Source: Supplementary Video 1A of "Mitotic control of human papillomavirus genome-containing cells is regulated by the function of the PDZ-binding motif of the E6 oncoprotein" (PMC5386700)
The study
The authors put whole HPV18 genomes, wild type or a mutant (E6ΔPDZ) whose E6 lacks the last four amino acids that form its PDZ-binding motif, into primary human foreskin keratinocytes from three donors, and examine how the cells divide.

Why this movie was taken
It belongs to the live imaging of unsynchronised colonies, in which mitoses were scored. This file should show E6ΔPDZ cells, donor not stated, grown on plastic over γ-irradiated J2-3T3 mouse fibroblast feeder cells. It is a single greyscale phase-contrast view without fluorescent markers, taken on a Cell-IQ system at 10x. The methods give one image every 7 min over 16 h; no clock or scale bar is visible in the first and last frames. According to the legend, a red circle marks the cell the authors followed; it is not visible in those two frames.

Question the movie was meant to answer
When a cell in such a colony enters mitosis, how does it go through it, how long does it take, and what comes out?

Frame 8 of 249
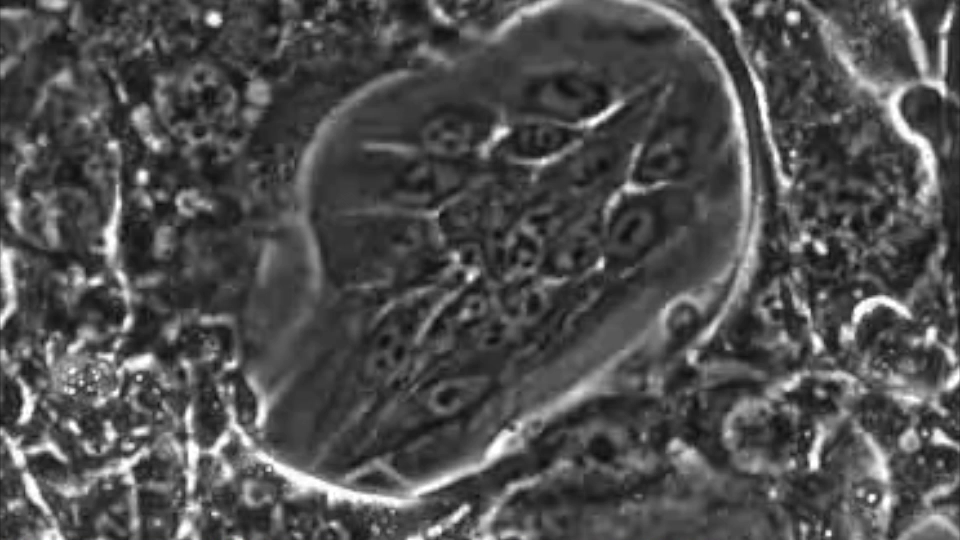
This is a small island of primary human keratinocytes carrying mutant HPV18 genomes, growing among mouse fibroblast feeders that irradiation has stopped from dividing but that still supply growth factors and matrix. From other work, HPV18 E7 disables pRb and so pushes cells into cycle, while E6 uses E6AP to destroy p53, weakening the checkpoint response. E6's C-terminal motif also binds PDZ proteins such as DLG1 and Scribble, which organise polarity and junctions; these cells lack that motif. A normal dividing keratinocyte retracts and rounds up, aligns its chromosomes, separates them, cleaves in two, and its daughters respread. The movie tests whether a cell here completes that sequence, how fast, and with what products.

For now the colony looks mostly in interphase: its cells lie flat, many with nuclei and dark nucleoli still discernible, and no metaphase plate or cleavage furrow is evident. The outer cells extend a broad, thin lamella with a smooth shared edge against the granular, irregular feeders, so the island is cohesive. Bright clefts mark thicker or partly separated cell borders inside. One lens-shaped cell near the top, bounded by such clefts, may be retracting, but it is not rounded. The small round body at the lower margin cannot be identified as a keratinocyte.

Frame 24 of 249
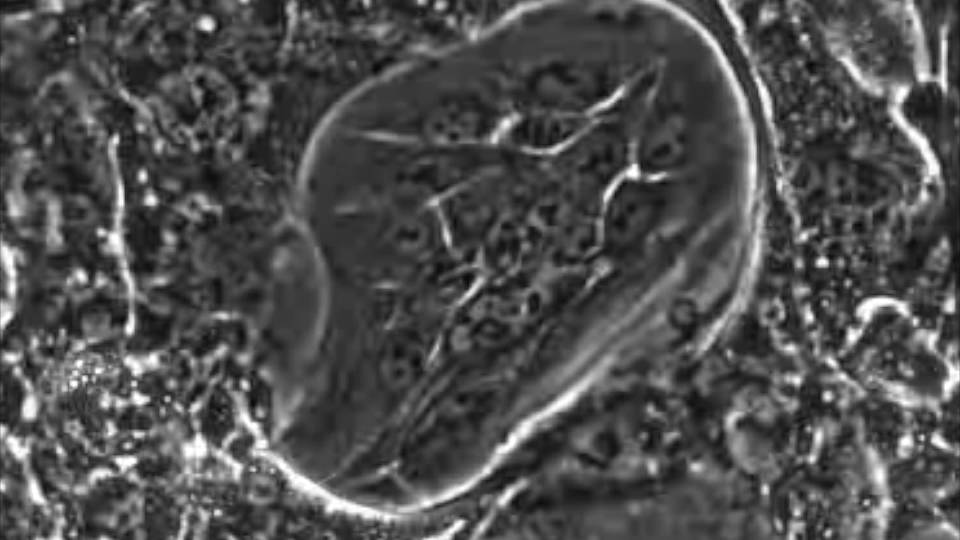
No cell has entered visible mitosis. The lens-shaped cell I flagged near the top stays flat between its neighbours, with dark granular contents and no rounding or plate, so mitotic retraction gains no support there.

The colony is instead remodelling as a sheet. Along the lower flank, marginal cells develop long pale streaks parallel to the free edge. These are probably ridges or folds in a lamella under tension, perhaps drawn by actomyosin, though one cell sliding over another could look similar. On the opposite side, the thin marginal lobe narrows as its outer edge withdraws, while the rest of the rim largely holds its position. Inside, the bright clefts shift and reconnect, one now running on below the lens-shaped cell, so the cells are adjusting their borders while the island stays cohesive. Some nuclei, including a conspicuous one near the lower end, become less distinct, but a focus change could explain that; it is not evidence of nuclear envelope breakdown.

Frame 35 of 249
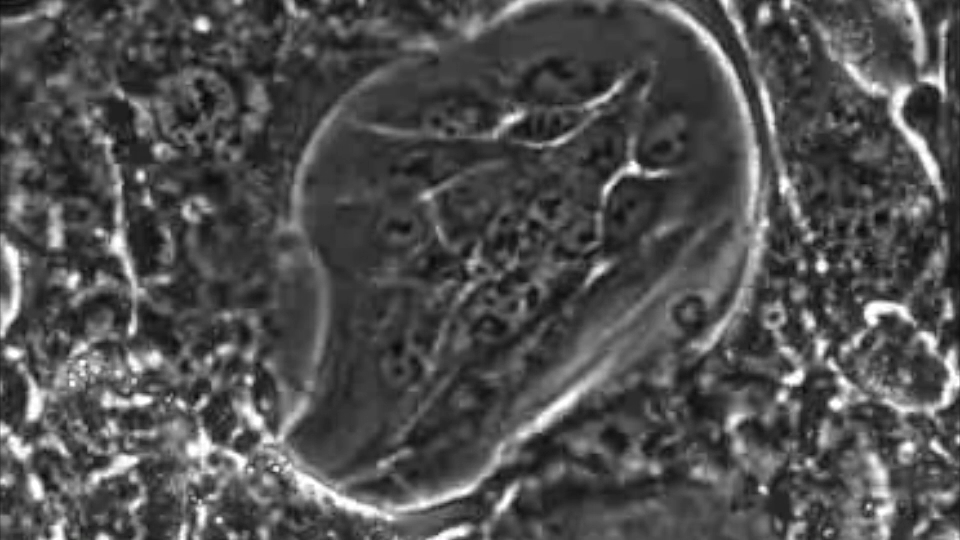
No cell enters mitosis here. The lens-shaped cell near the top keeps its flat outline and dark granular contents between the same clefts, and the nuclei that can be resolved still look interphase, with discernible nucleoli.

What continues is slow retraction on one flank. The thin side lobe narrows again and the colony's corner below it draws inward, while the opposite rim stays in place. Marginal cells there are probably losing adhesion or contracting their lamella as feeders press alongside, although a neighbouring cell sliding beneath the edge could look the same. Several central clefts become fainter, which could mean that cells are flattening back against each other, but a small focus shift would do this too. The round body at the lower margin now shows a clearer dark ring. It may be a marginal cell's nucleus or a rounded remnant, and nothing marks it as mitotic.

These changes come in one step because each recorded image is held for about eight frames. If each image is one 7-min exposure, this remodelling took about 7 min.

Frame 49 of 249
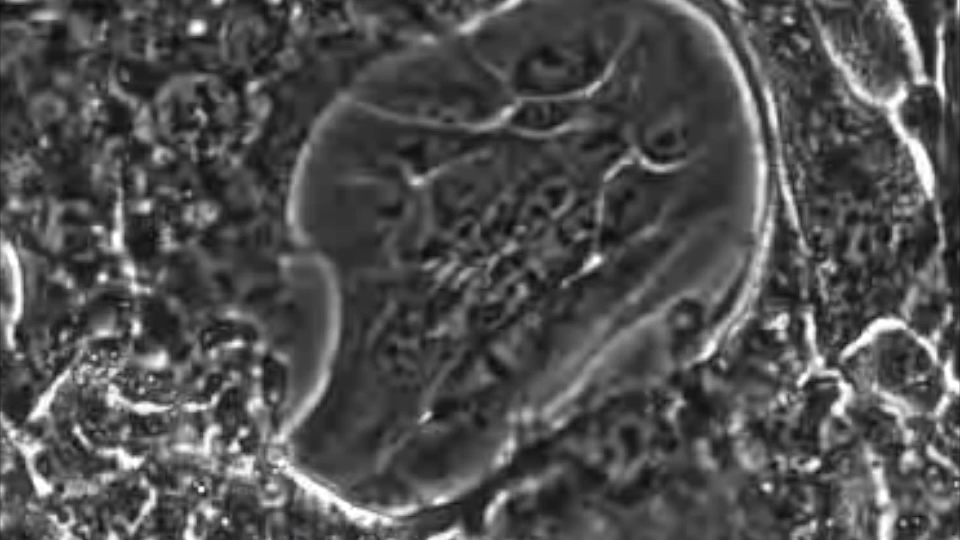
Still no cell enters mitosis: nothing rounds up, and no plate or furrow appears. What the colony does is rearrange its contacts. Near the top, the cell just above the lens-shaped one becomes better outlined, as a new cleft runs from its lower corner toward the rim and another curves up its far side. It is probably retracting slightly or thickening along those borders. Its large nucleus still shows dark nucleoli, so this is interphase, though the cell is worth following. The lens-shaped cell itself stays flat.

The rim shifts unevenly. The edge opposite the notch advances slightly toward the neighbouring feeder process, while the notch deepens. Its inner boundary now resembles the colony's own margin, so the pale lobe I called marginal may instead belong to a neighbouring cell or to a thin protrusion beneath it. On the lower flank the pale folds redistribute and the bright edge breaks up, consistent with changing lamellar tension. The round body persists there without rounding further or dividing.

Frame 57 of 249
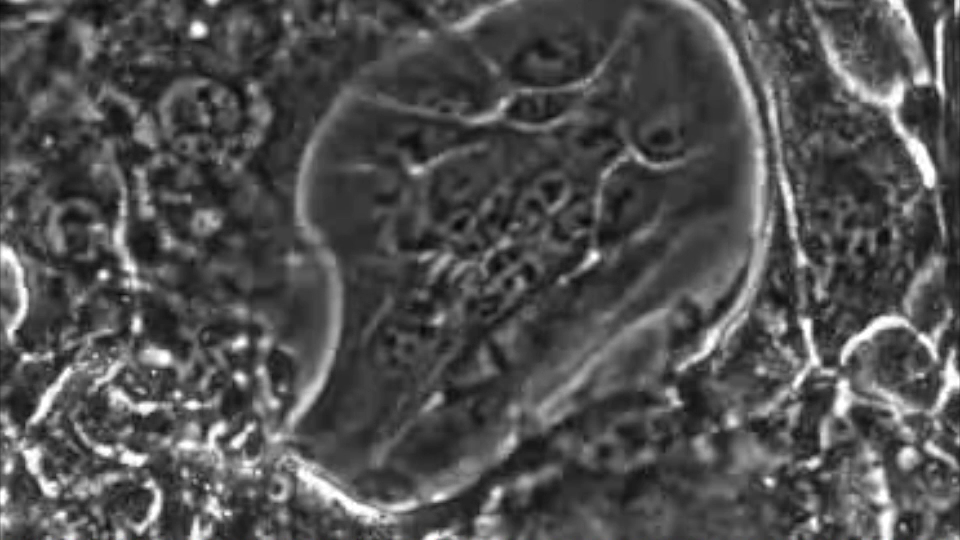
No cell enters mitosis here; the colony again remodels its edge. On the notched side, the keratinocyte margin above the notch draws slightly inward and joins the inner boundary, so the former sharp step becomes one smooth S-shaped edge. The pale lobe outside it fades at the same time. A thin protrusion withdrawing or flattening would explain both changes, and line tension along the shared margin probably smooths the corner, though a neighbouring cell slipping away remains possible.

On the lower flank, the pale folds sharpen and shift while the round body loses its clean dark ring and becomes irregular. That weakens the idea of a stable rounded cell, although a focus change could contribute.

The cell above the lens-shaped one keeps its dark nucleoli and its borders scarcely move, so the retraction I suspected there has not progressed. The lens-shaped cell also stays flat. The central granules rearrange without forming a plate, so they offer no sign of chromosome alignment. All this appears in a single step after a still period.

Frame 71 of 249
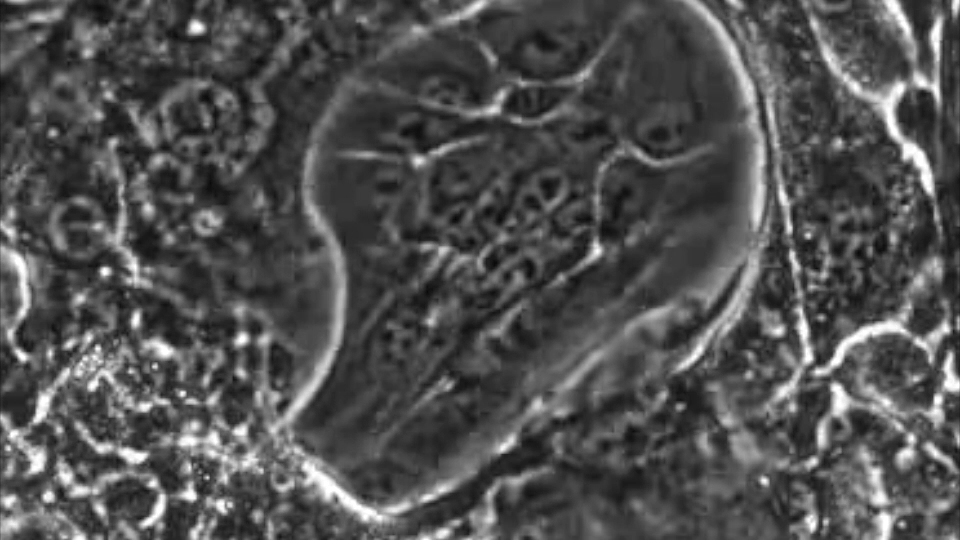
No keratinocyte enters mitosis, and the colony keeps adjusting its edge and internal contacts. The notched flank draws inward slightly above the notch, so its S-curve becomes smoother, which fits contractile tension along a shared margin. On the lower flank, the pale folds flatten into a more continuous border. The round body there loses contrast but can still be traced as a paler centre with a broken dark ring against the edge. It leaves no daughter pair that would suggest a division, and its identity remains open.

Clefts sharpen around the cell on the notched side of the lens-shaped cell, whose nucleus and nucleoli are now clearer, supporting interphase. The lens-shaped cell remains flat.

Beside the colony's lower corner, feeder material becomes packed with small bright granules. Vacuolation or breakdown of irradiated feeders is possible, but fine detail sharpens elsewhere too, so refocusing may contribute. Again the changes arrive in a single step, with stillness before and little afterward, so their order cannot be read.

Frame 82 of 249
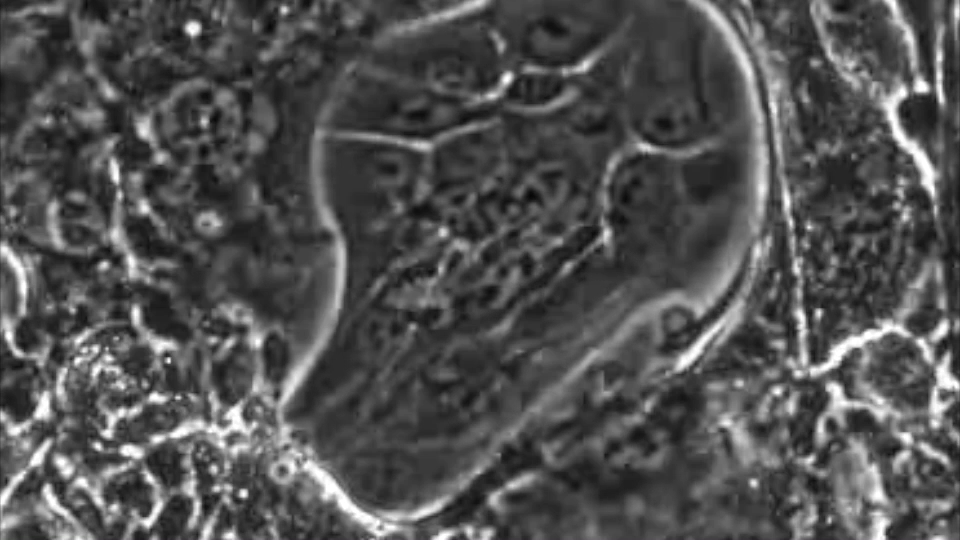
No cell enters mitosis, and the colony goes on reshaping its borders in two separate steps. Inside, the cleft on the notched side brightens and now runs unbroken to the free rim, so the two marginal cells there share a clearly outlined border. They are probably thickening or pulling slightly against each other along it. That rim draws in a little and the smooth S-curve regains a small kink, perhaps where two cells pull unequally.

On the lower flank, the keratinocyte margin resolves into one sharp edge with a deeper inlet near the neighbouring process, consistent with lamellar retraction. The small round body just outside it regains a clear dark ring, so it is a lasting structure, but its identity remains open. The lens-shaped cell stays flat.

Beside the lower corner, the granular feeder material gathers within a curved outline, perhaps a feeder contracting or degenerating; this does not establish a rounded mitotic cell.

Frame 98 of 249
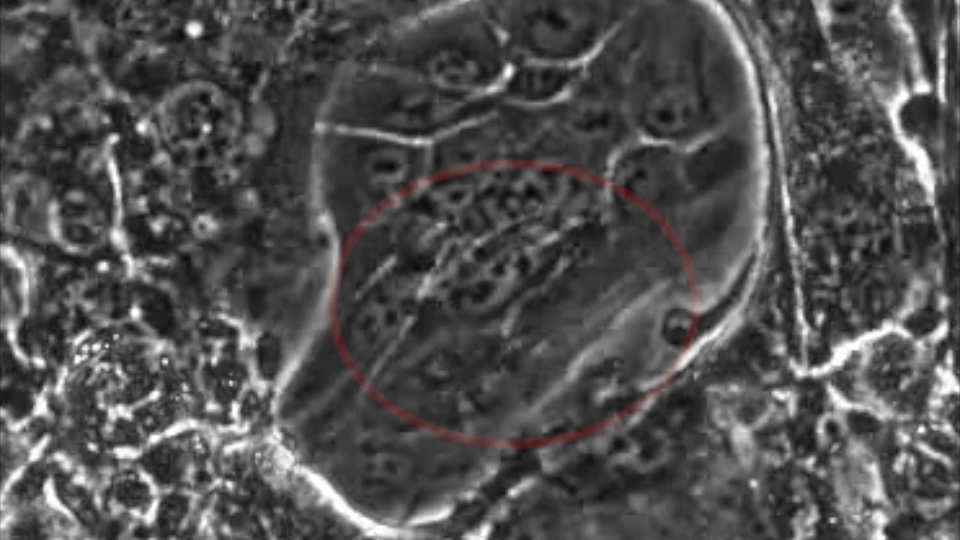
The authors' circle now appears, but the tissue inside it is not visibly in mitosis: it stays flat, with no rounding, plate or furrow. It encloses the granular centre and part of the lower flank, so the lens-shaped cell I have been following, which lies outside it, is not their target. The granular centre holds many small rounded profiles with dark spots, packed with few clear borders between them. One guess is a very large cell with several nuclei or a lobed nucleus, which could follow failed division; overlapping cells, or vesicles, could look the same.

In one step, straight bright ridges sharpen along the centre's long axis, the cleft on its far side fades in its lower part, and the sharp lower margin breaks into parallel folds. Shifting actomyosin tension or altered cell overlap probably explains this, although nuclei with nucleoli also become clearer nearby, so focus may contribute. Those nuclei remain interphase.

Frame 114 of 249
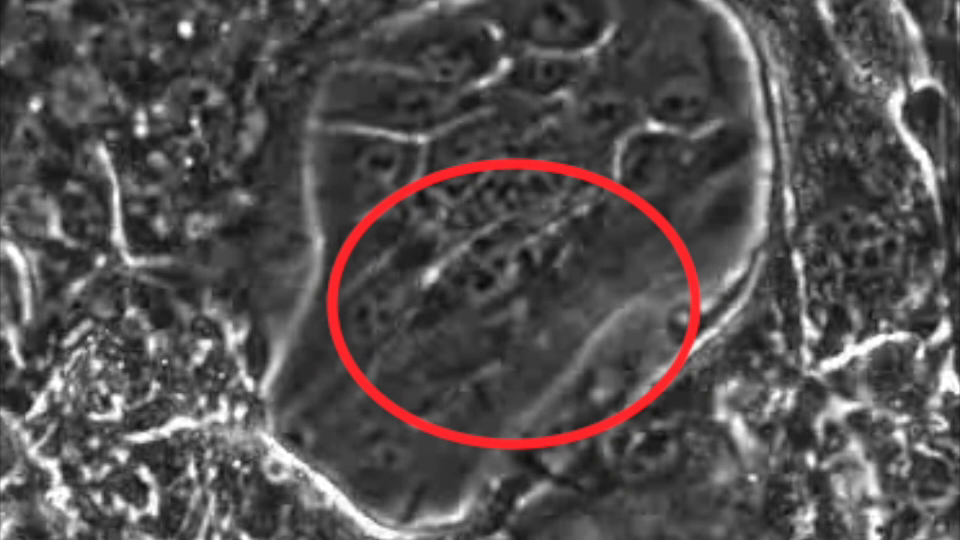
The circled region still shows no mitosis: nothing rounds up, and no plate or furrow forms. In a first step the granular centre reorganises. Its several parallel ridges give way to one dominant beaded line ending in a bright spot, with rounded, dark-spotted profiles on both sides. The line is probably a cell border or a tension fold; if it is a border, these profiles belong to at least two cells, which would weaken my guess of one multinucleate cell.

In the same step the parallel folds of the lower flank merge into one smooth, curved ridge, consistent with a lamella edge riding over a neighbour or a contractile fold. The small round body persists outside it through a second step, without dividing. The notched flank moves slightly outward and its kink softens, reversing the earlier retraction, so those marginal cells probably respread. Around the lens-shaped cell, still flat, clefts break up; closer apposition or defocus could explain that.

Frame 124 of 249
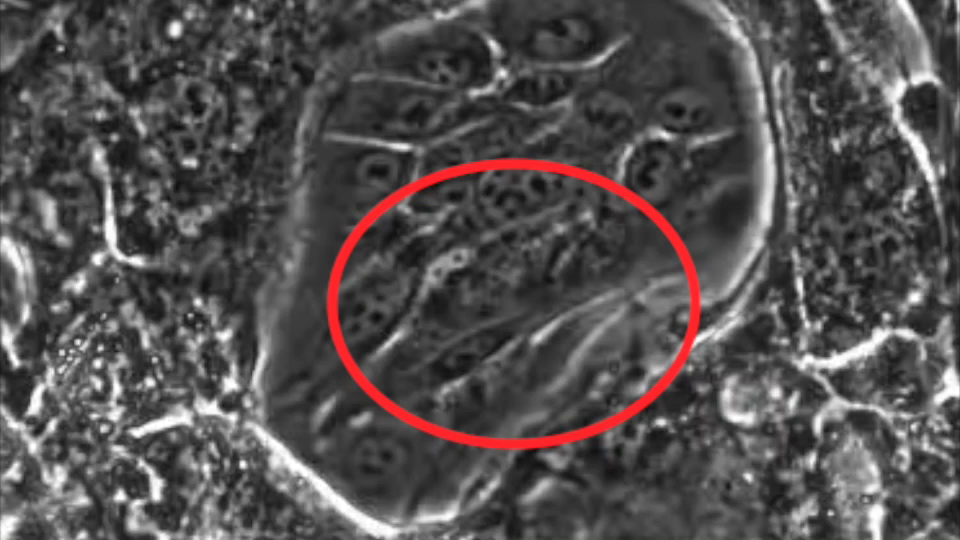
No cell in the circled region is visibly in mitosis, but the granular centre now resolves better into interphase cells. Just inside its upper border, a rounded nucleus with several dark nucleoli becomes clear, and others stand out on the notched side and toward the colony's lower end. Some of the "many rounded profiles" I described were therefore probably nucleoli within a few nuclei, which further weakens the idea of one giant multinucleate cell. Sharper nuclei throughout the colony suggest better focus as well as any real change.

The beaded central line becomes a bright, branched cleft with a swelling that holds two small dark spots. A narrow cell squeezed between neighbours, or vesicles in a separating border, could produce this; it is not a plate. The single lower ridge splits into several oblique folds, probably as tension shifts or cells overlap differently. The notched flank blurs in a first step, then its lower part moves outward in a second, so the marginal cells continue to respread there.

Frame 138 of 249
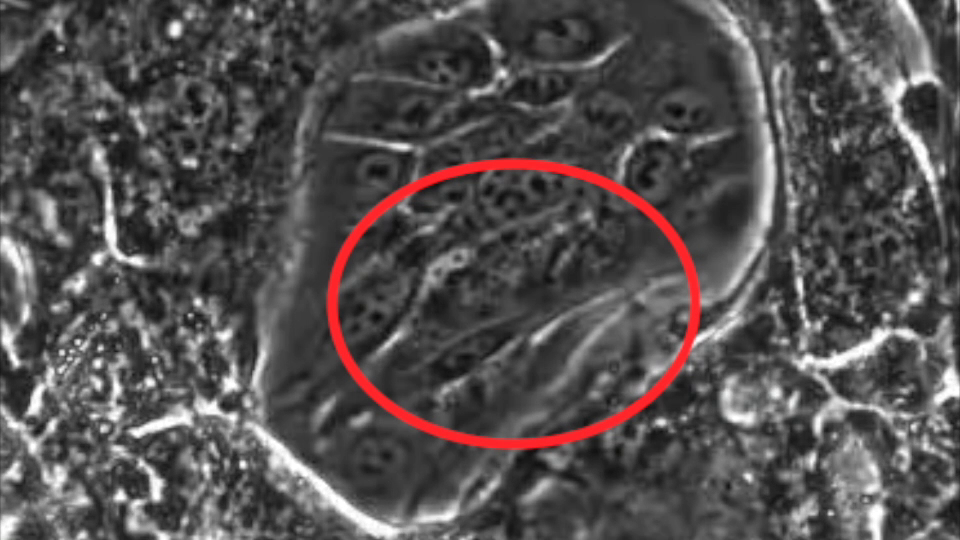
The colony shows no visible change over this interval. Cells in the circled region stay flat, the nuclei near its upper border keep their dark nucleoli, and the branched cleft with its two-spotted swelling and the lower-flank folds hold their form, so no mitosis is recognisable here.

This stillness says nothing about the cells' physiology. Even the fine granules in the feeders and the details of the colony rim keep their places, because one recorded image is being shown. Until now a new image has come every eight or nine frames, and this one stays for longer, so one exposure has probably been dropped. I would not read this as arrest, but time has probably passed unseen, long enough for a cell to start mitosis between images. The persisting nucleoli still point to interphase in the nuclei that can be resolved at the last exposure, but which cell within the circle the authors followed remains unclear.

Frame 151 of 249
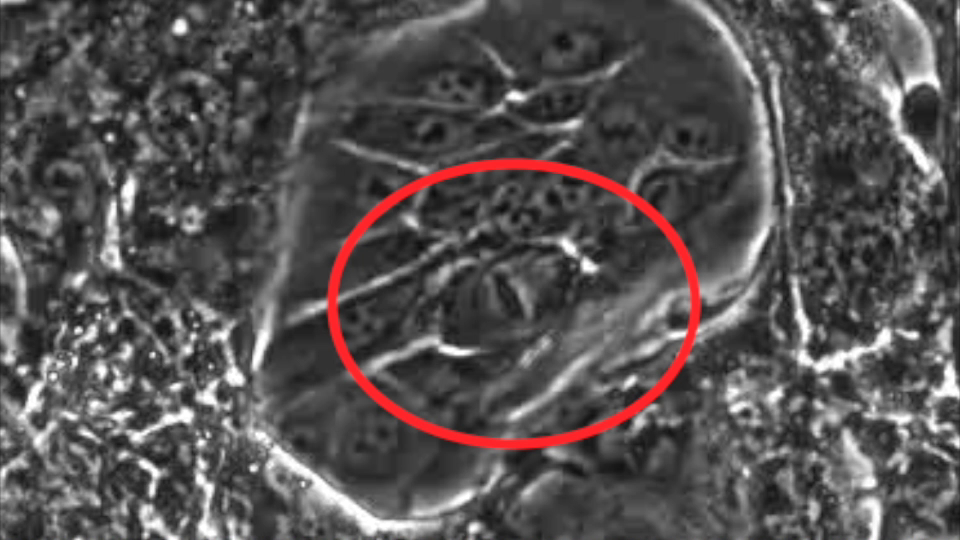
A keratinocyte in the centre of the circled region is now in mitosis, very probably metaphase: its granular interior has cleared, and a single dark bar, which I read as the chromosome plate seen edge-on, stands between paler zones. That view places the spindle roughly in the plane of the sheet, lying along the cell's long axis. The bright cleft now arches around the cell, and a second cleft sharpens below it, consistent with mitotic retraction. The cell rounds only partly, probably because its neighbours still hold it.

The plate appears in one step. In a second step it looks longer and crisper but does not split, and no furrow forms, so chromosomes are probably still completing attachment and the spindle checkpoint has not yet released anaphase.

Earlier I leaned on neighbouring nucleoli to call this region interphase; this cell had no clear nucleus and may already have been in prophase or prometaphase. Neighbours keep their nucleoli.

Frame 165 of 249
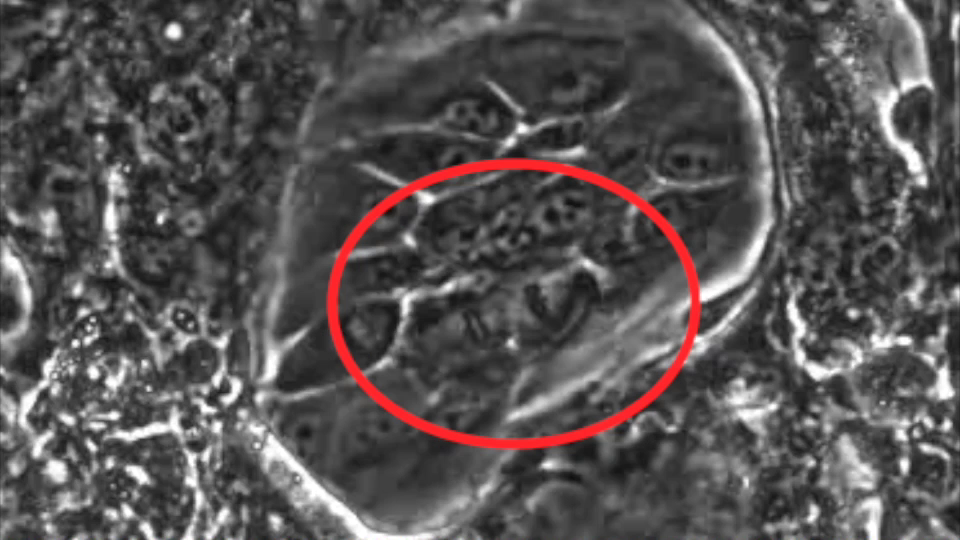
The circled keratinocyte has entered anaphase. Its single plate is gone, replaced by two separate dark chromatin masses on either side of where it stood, about one and a half plate lengths apart along the cell's long axis. APC/C has presumably triggered cohesin cleavage, letting the spindle pull the chromatids apart.

The masses look different: the one toward the notched flank is a pair of short bars, the other a larger U. A pair of dark lines is how one edge-on chromatid set appears in this contrast, as in the companion wild-type movie labelled normal division, so the bars are probably a single set and the U a tilted or curved one. Only two masses are seen, which favours a bipolar spindle, but their chromosome content cannot be compared. A bright spot between them may mark an early furrow.

The neighbour toward the notched flank is changing too. Its nucleus has lost its several distinct nucleoli, and its inner end bulges against the circled cell behind a sharp curved cleft, so it is probably entering mitosis itself. Other resolved nuclei keep nucleoli.

The image before this one was held twice as long as usual. If each regular refresh is 7 min, the plate lasted at least 7 min and less than 35 min.

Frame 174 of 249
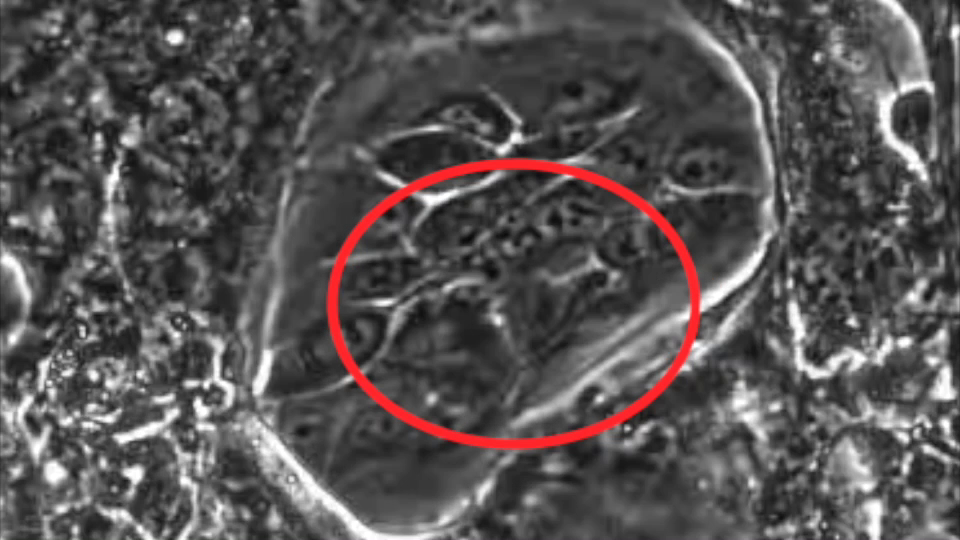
Two neighbouring keratinocytes are now at successive stages of division. The circled cell has probably cleaved, or nearly so: a narrow bright border crosses it where the metaphase plate stood and through the earlier bright spot. An actomyosin ring positioned by the anaphase spindle would pinch there. The bars and U are no longer distinct, probably because chromatin is decondensing, though defocus could hide them. Phase contrast shows no midbody, so a bridge may remain.

The neighbour toward the notched flank, which had lost its nucleoli, is now in anaphase. Two curved dark chromatin sets lie apart along its long axis, one nearer the colony rim and one nearer the circled cell, and the cell stays elongated between its clefts. Its metaphase fell between images.

Near the top, the cell on the notched side of the lens-shaped cell darkens, its nucleolus can no longer be picked out, and the clefts around it widen. It is retracting, perhaps on entering mitosis, although no plate is visible. The lens-shaped cell itself has become a thin sliver beside it.

This is one regular refresh, so the change from anaphase to a border took about 7 min if the stated interval holds.

